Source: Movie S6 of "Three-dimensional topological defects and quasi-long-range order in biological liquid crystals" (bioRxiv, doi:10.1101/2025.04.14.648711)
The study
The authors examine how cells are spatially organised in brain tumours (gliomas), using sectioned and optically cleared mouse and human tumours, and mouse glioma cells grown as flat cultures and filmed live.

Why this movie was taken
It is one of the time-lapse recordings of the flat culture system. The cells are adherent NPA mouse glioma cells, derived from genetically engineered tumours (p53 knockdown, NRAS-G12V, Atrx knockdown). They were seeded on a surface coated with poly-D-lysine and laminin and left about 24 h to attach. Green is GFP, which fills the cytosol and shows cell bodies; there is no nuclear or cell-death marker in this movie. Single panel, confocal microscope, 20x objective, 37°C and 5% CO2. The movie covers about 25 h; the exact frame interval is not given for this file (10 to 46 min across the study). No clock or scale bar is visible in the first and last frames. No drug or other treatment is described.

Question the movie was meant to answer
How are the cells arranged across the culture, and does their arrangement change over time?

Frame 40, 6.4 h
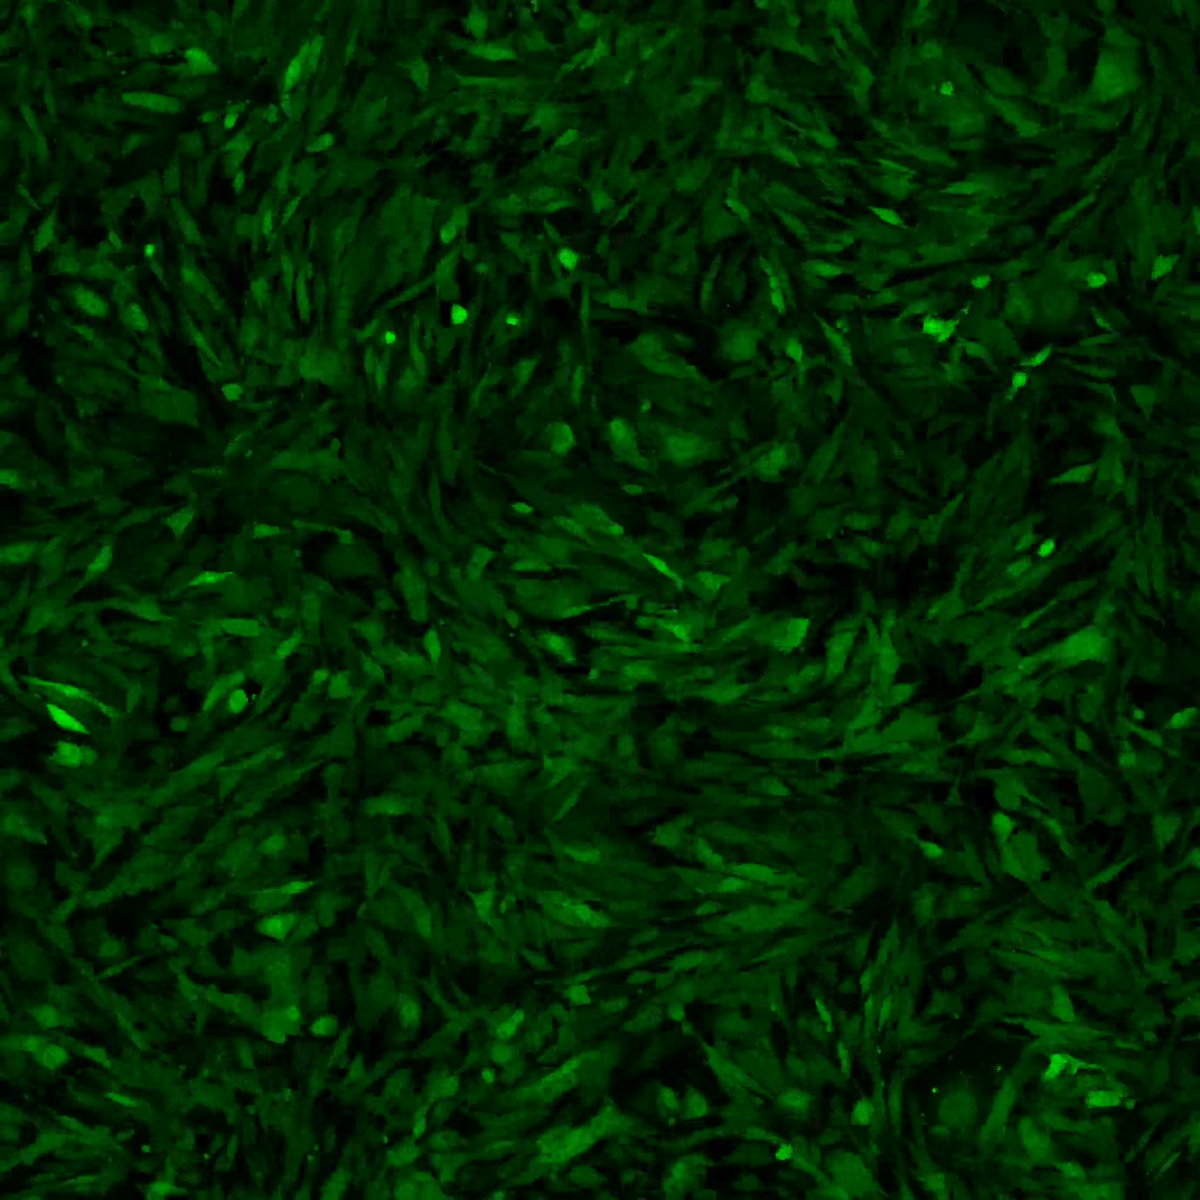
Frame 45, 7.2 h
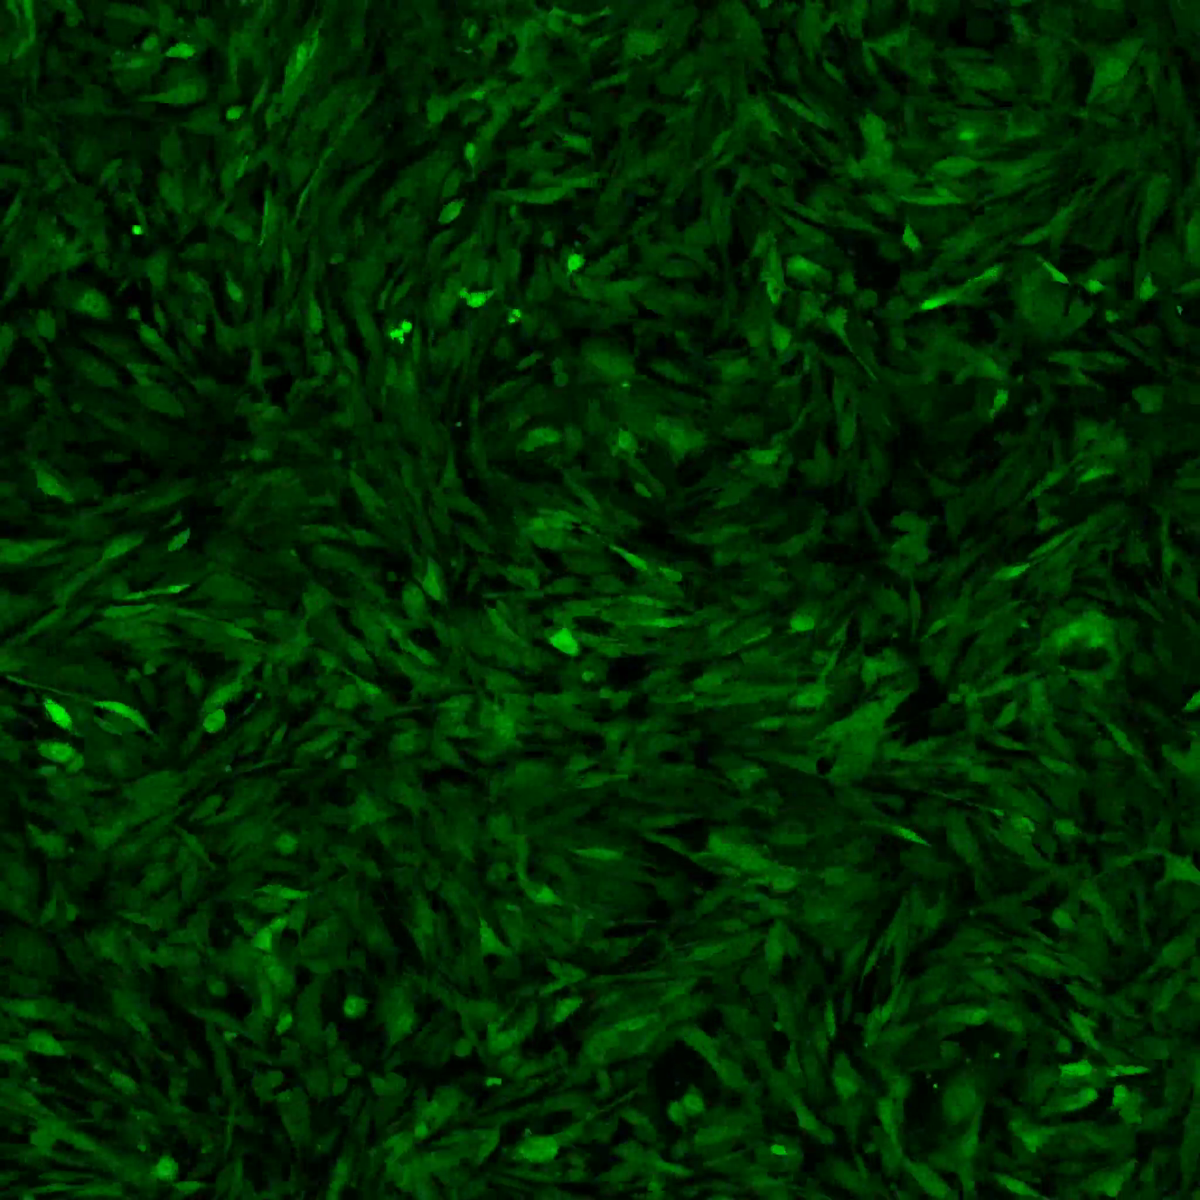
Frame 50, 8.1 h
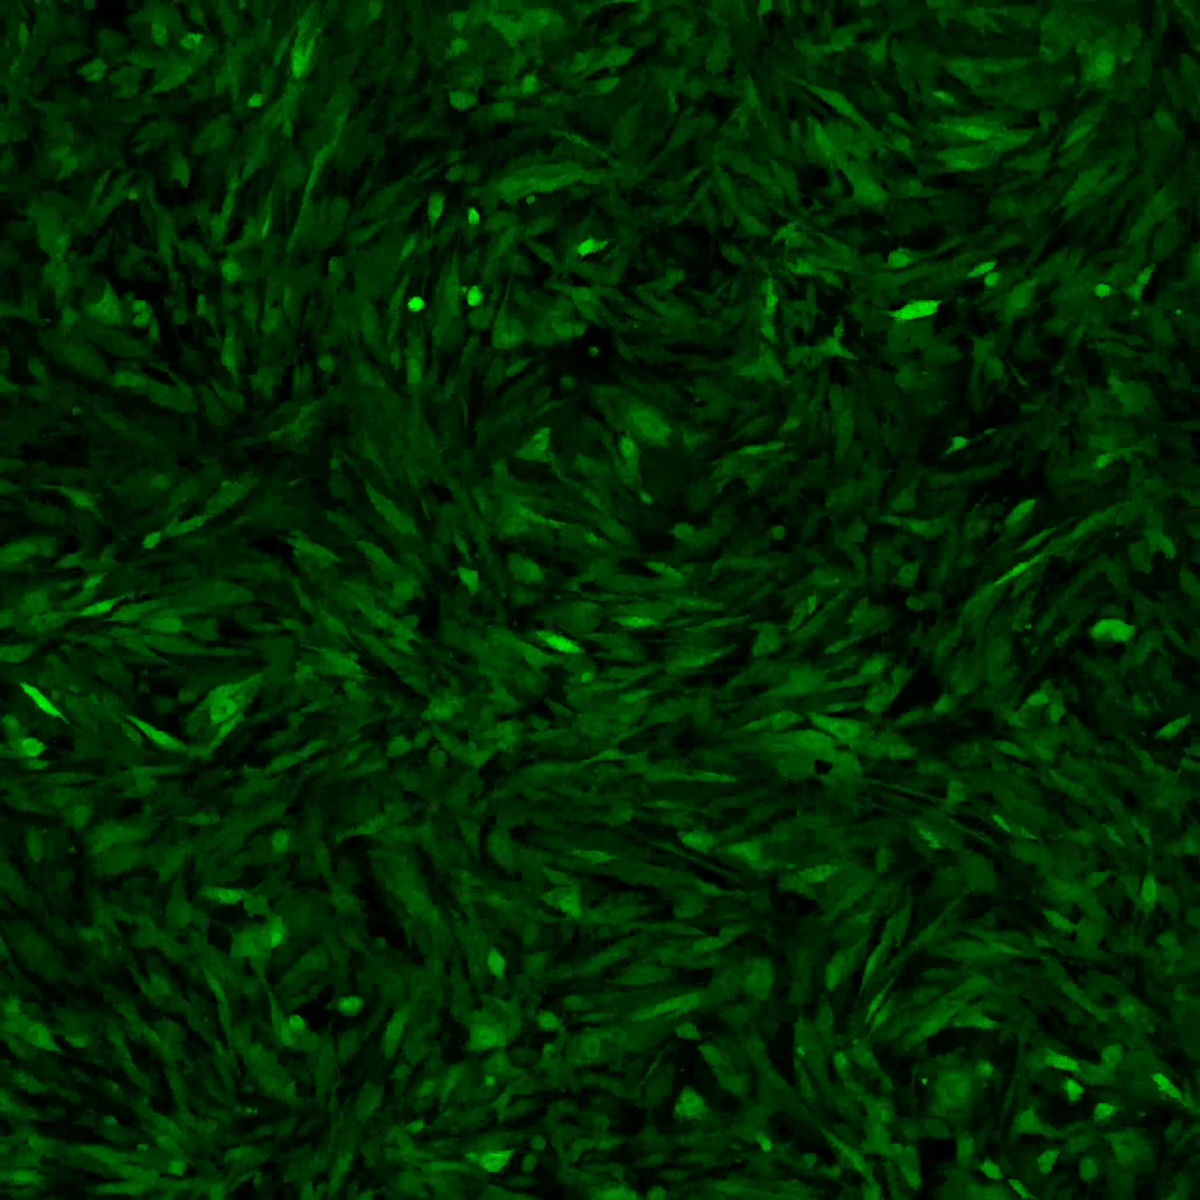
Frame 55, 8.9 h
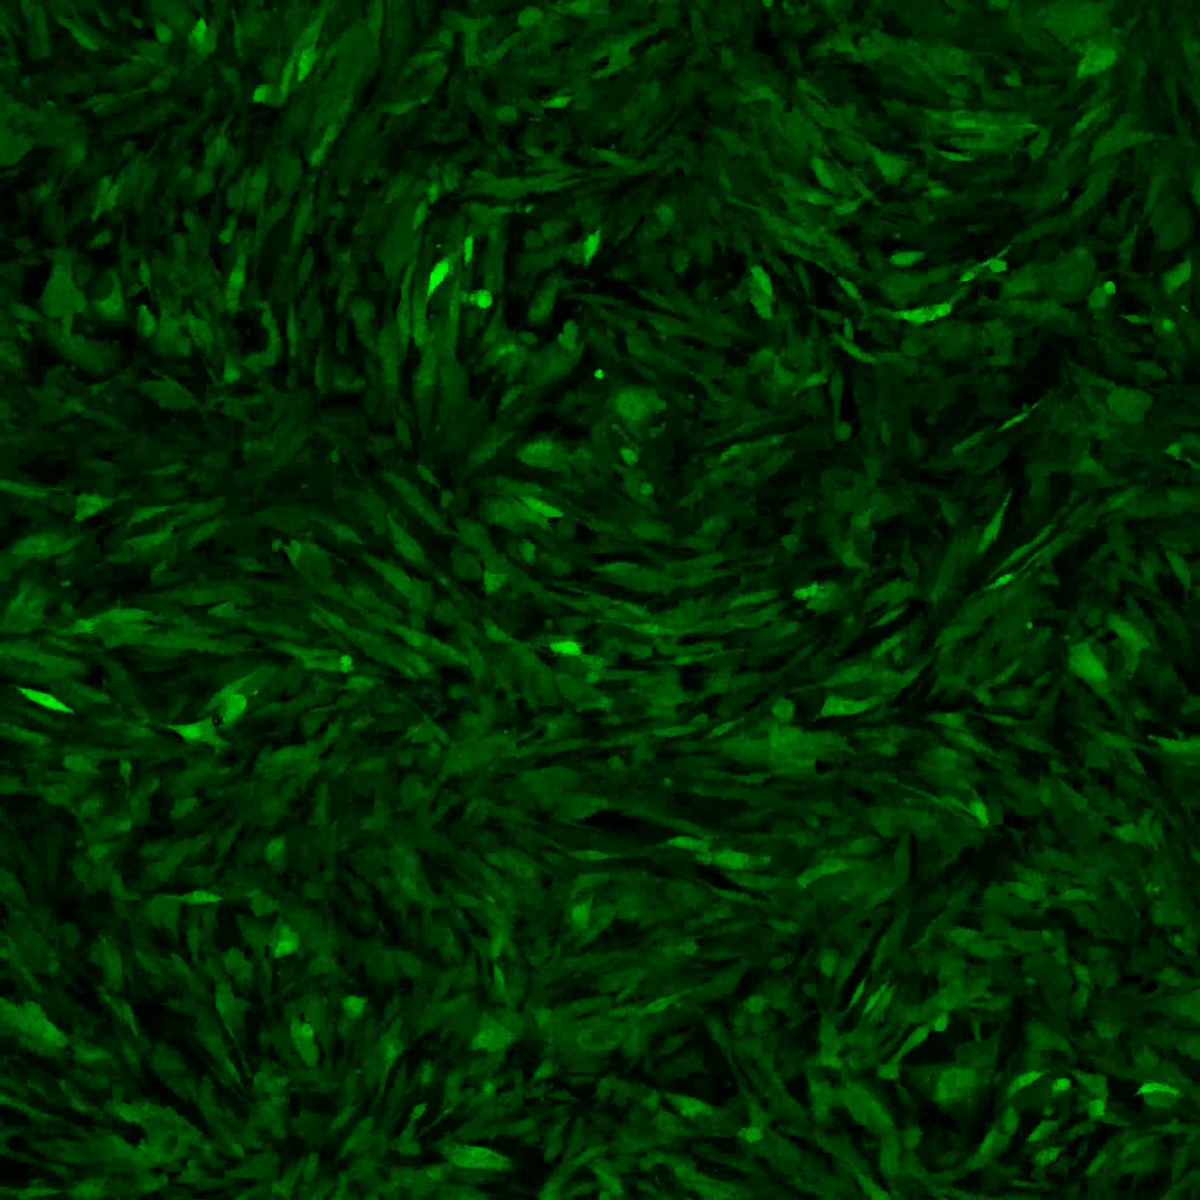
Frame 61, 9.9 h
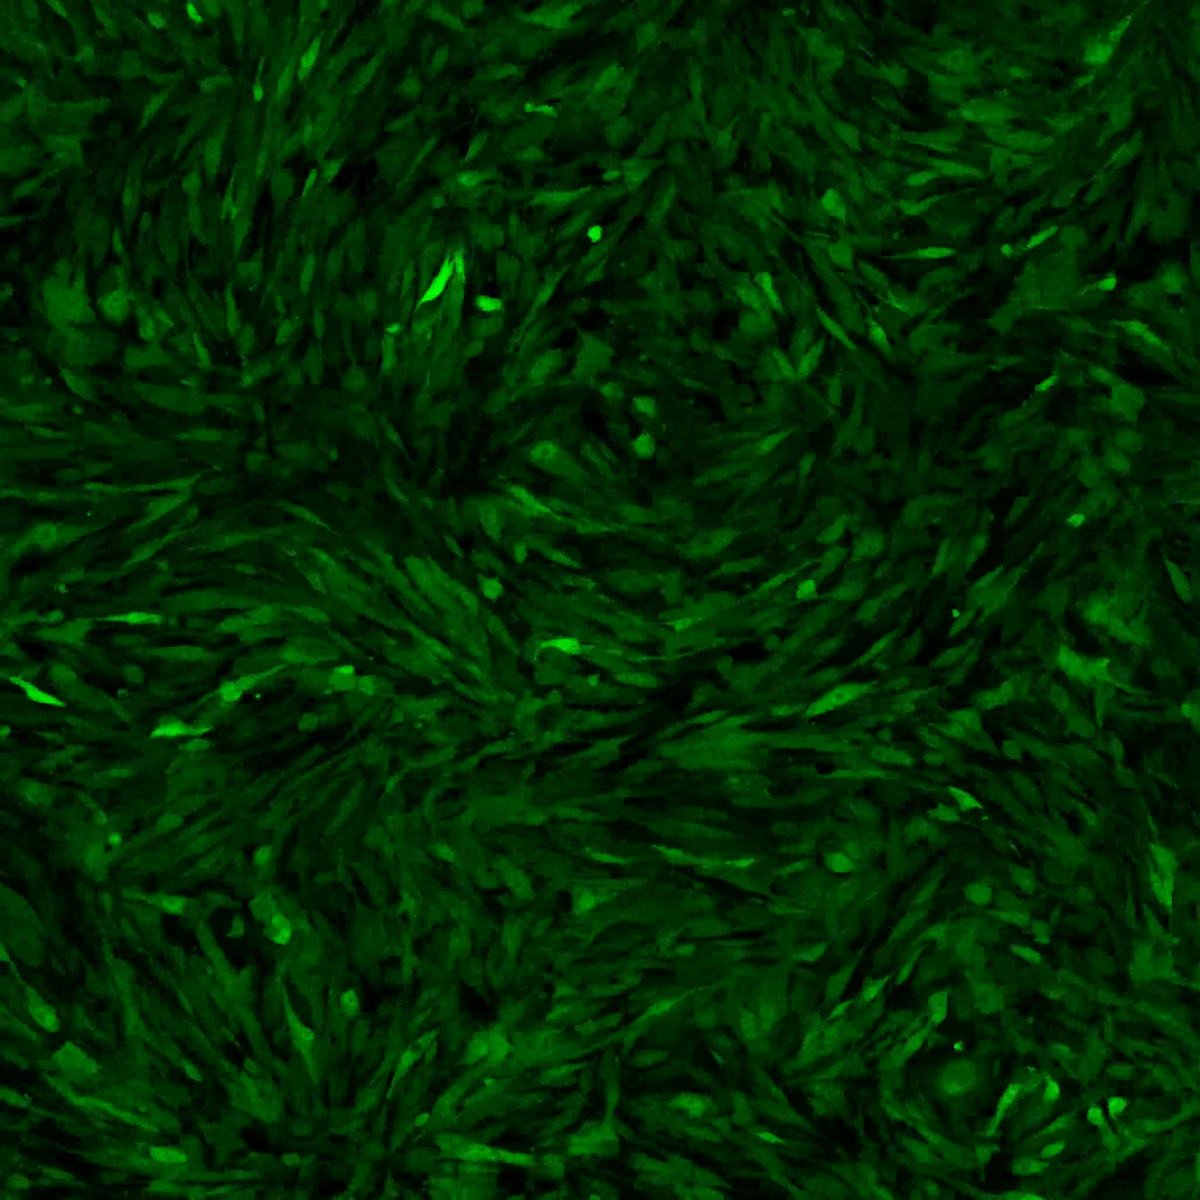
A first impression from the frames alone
A cell that blebs, shrinks and breaks into lobes re-forms, then becomes a long-lived spindle. Seen: at about 5.8 h a bright cell turns ragged with blebs and shrinks to less than half its area. At 7.2 h it appears as a cluster of lobes, by 7.6-8.1 h it is one smooth round body, and by 8.6 h it is a spindle parallel to its neighbours. A bright cell that continues plausibly from it is still elongated at 25 h. Inference: this could be recovery from an early apoptotic programme (anastasis), amoeboid-type blebbing during loss of adhesion, or blebbing in a prolonged mitosis. Recovery after executioner caspase activation is known in other cells. Here it would mean that shape alone overcounts death in these p53-knockdown cells. Identity rests on position between frames about 10 min apart.

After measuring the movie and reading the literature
One blebbing, lobed glioma cell apparently re-spreads
In one event, a very bright tumour cell blebbed, became a small ball, briefly showed three touching lobes, smoothed over and within about two and a half hours was replaced one-for-one by an equally bright spindle, most likely the same cell flattening again, but with no death or nuclear marker the cause is untested.

First, what could not be tested: this movie has no death marker, no nuclear label and one focal plane, so the cause of the event stays open. The event was seen once.

A cell that blebs, shrinks and falls into lobes is usually read as dying. Here one unusually bright mouse glioma cell does all three, and a spindle then stands in its place. It is spread until frame 35, buds at frame 36 (about 5.8 h), is a ball of less than half its former area at 37, is smallest at 40, shows three touching lobes at 45 (7.2 h), is smooth again from 47 to 51 and is elongated from 52.

It is probably the same cell. There is no drift; at the jump from frame 51 to 52 the nearest other bright body was 49 px away and stayed, and only 3-5 objects per field were this bright. A cell dropping in from above is not excluded. The claim that the rod at 25 h is this cell is weaker, since near frames 76-90 it merges in the image with a second bright cell.

Total signal fell to about a quarter and came back. I infer that the protein was not lost and that a thin slice caught only part of a rounded, raised cell; pixel clipping contributes. Blebs fit, because a cell that rounds fast stores surplus surface in them (PMC4807848). A failed division would also leave one product with all the signal. Against lift-off, the defocus test gave no support, and both area jumps happen within one interval.

Recovery from early apoptosis remains possible and cannot be told apart by shape. It would not be a new phenomenon: untreated HeLa cells with spontaneous caspase activation survive about half the time, and one blebbed through an abortive mitosis and ended as a single cell (PMC9942801). Fragments can re-join after drug removal (PMC6170572). What is left as new is the setting, in one cell.

Other counts are against generality. Of three bright bodies in this neighbourhood that blebbed or lobed, one recovered; two vanished. At threshold 126, 14 tracks in S6 shrank and one, this cell, met the recovery rule. The same detector found no clear case in S5, and S7 and S8 are sampled too slowly to follow it.

The source paper does not mention it in the passages, supplement search or flat-culture figures examined (Figs. 4, S16, S17). It measures death by caspase dye, so its result is unaffected.

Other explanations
1. Early apoptosis, then recovery (anastasis), about 20%. FOR: blebs, shrinkage, lobes, and published recovery in untreated HeLa cells (PMC9942801). A small body about 120 px away broke into pieces at frames 45-48 and was gone by 51, so death occurs in the same field. AGAINST: no death marker; those shapes are not specific. Untested.
2. Failed or slipped mitosis with blebbing, about 20%, counted inside the best explanation. FOR: about 2.4 h round, lobes at 7.2 h, one product with all the signal, p53 knocked down. AGAINST: no nuclear label, no two-way furrow seen. Untested.
3. Identity error: the blebbing cell died and another cell dropped in, about 15%. FOR: abrupt jump at 51-52; one plane only. AGAINST: one-for-one replacement, matching signal, no in-plane bright source within 48 px, rarity of such cells.
4. Compression, display scaling or splice, about 5%. FOR: video is compressed and partly clipped. AGAINST: neighbours unchanged across the jumps; shift at most 0.5 px.

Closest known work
Nearest: PMC9942801 (opened, passages). Untreated HeLa cells with spontaneous caspase activation survive about half the time; one figure shows a cell in abortive mitosis that blebs, tries again and ends as one daughter. Same: untreated, blebbing, single survivor. Differs: HeLa, with caspase reporter. Left as new: only the setting, one glioma cell in an aligned crowded layer.
PMC6170572 (opened, passages): HeLa cells shrink, bleb, fragment and re-join after an inducer is washed out; H446 fragments also re-join. Differs: drug-induced.
PMC4807848 (opened, passages): rounding stores excess surface in bleb-like protrusions.
PMC8124513 (opened, passages): untreated SW620, C33a and HeLa cells detach and re-attach, floating cells arising mostly around division. No lobes found in the passages read.
PMC4696517 (opened, passages): mitotic MDCK cells escape confinement, daughters return.
PMC12610564 (opened, passages): review of recovery after apoptotic bodies.
PMC4876976 (abstract opening only): apoptotic bodies form blebbishields in cancer stem cells.

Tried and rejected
- First compact-body script failed on a property name; re-run.
- First shrink-and-recover detector missed this cell, so its null was discarded. The revised one finds it at all five thresholds. At threshold 126, 14 tracks shrank and 1 met the recovery rule, this cell; at lower thresholds 6-16 did, at the highest 2. Nine windows (eight sites, one shown twice) of other hits were displayed: ordinary partial rounding, flicker or linking errors, none with lobes and recovery; the rest were not viewed. S6 therefore gives 1 clear case, not a rate.
- Galleries of 29 compact bodies: several faded; this was the one that clearly re-spread from a small lobed ball.
- Right-hand blebbing neighbour: stayed round, shrank at frame 76, gone soon after; not a second case.
- Caspase movies: compact green bodies with red/green >0.5 were 0-3% before frame 50 and 34-38% after. Not a test of blebbing cells: red objects are small debris and colour balance changes late.
- Defocus halo test did not support lift-off.

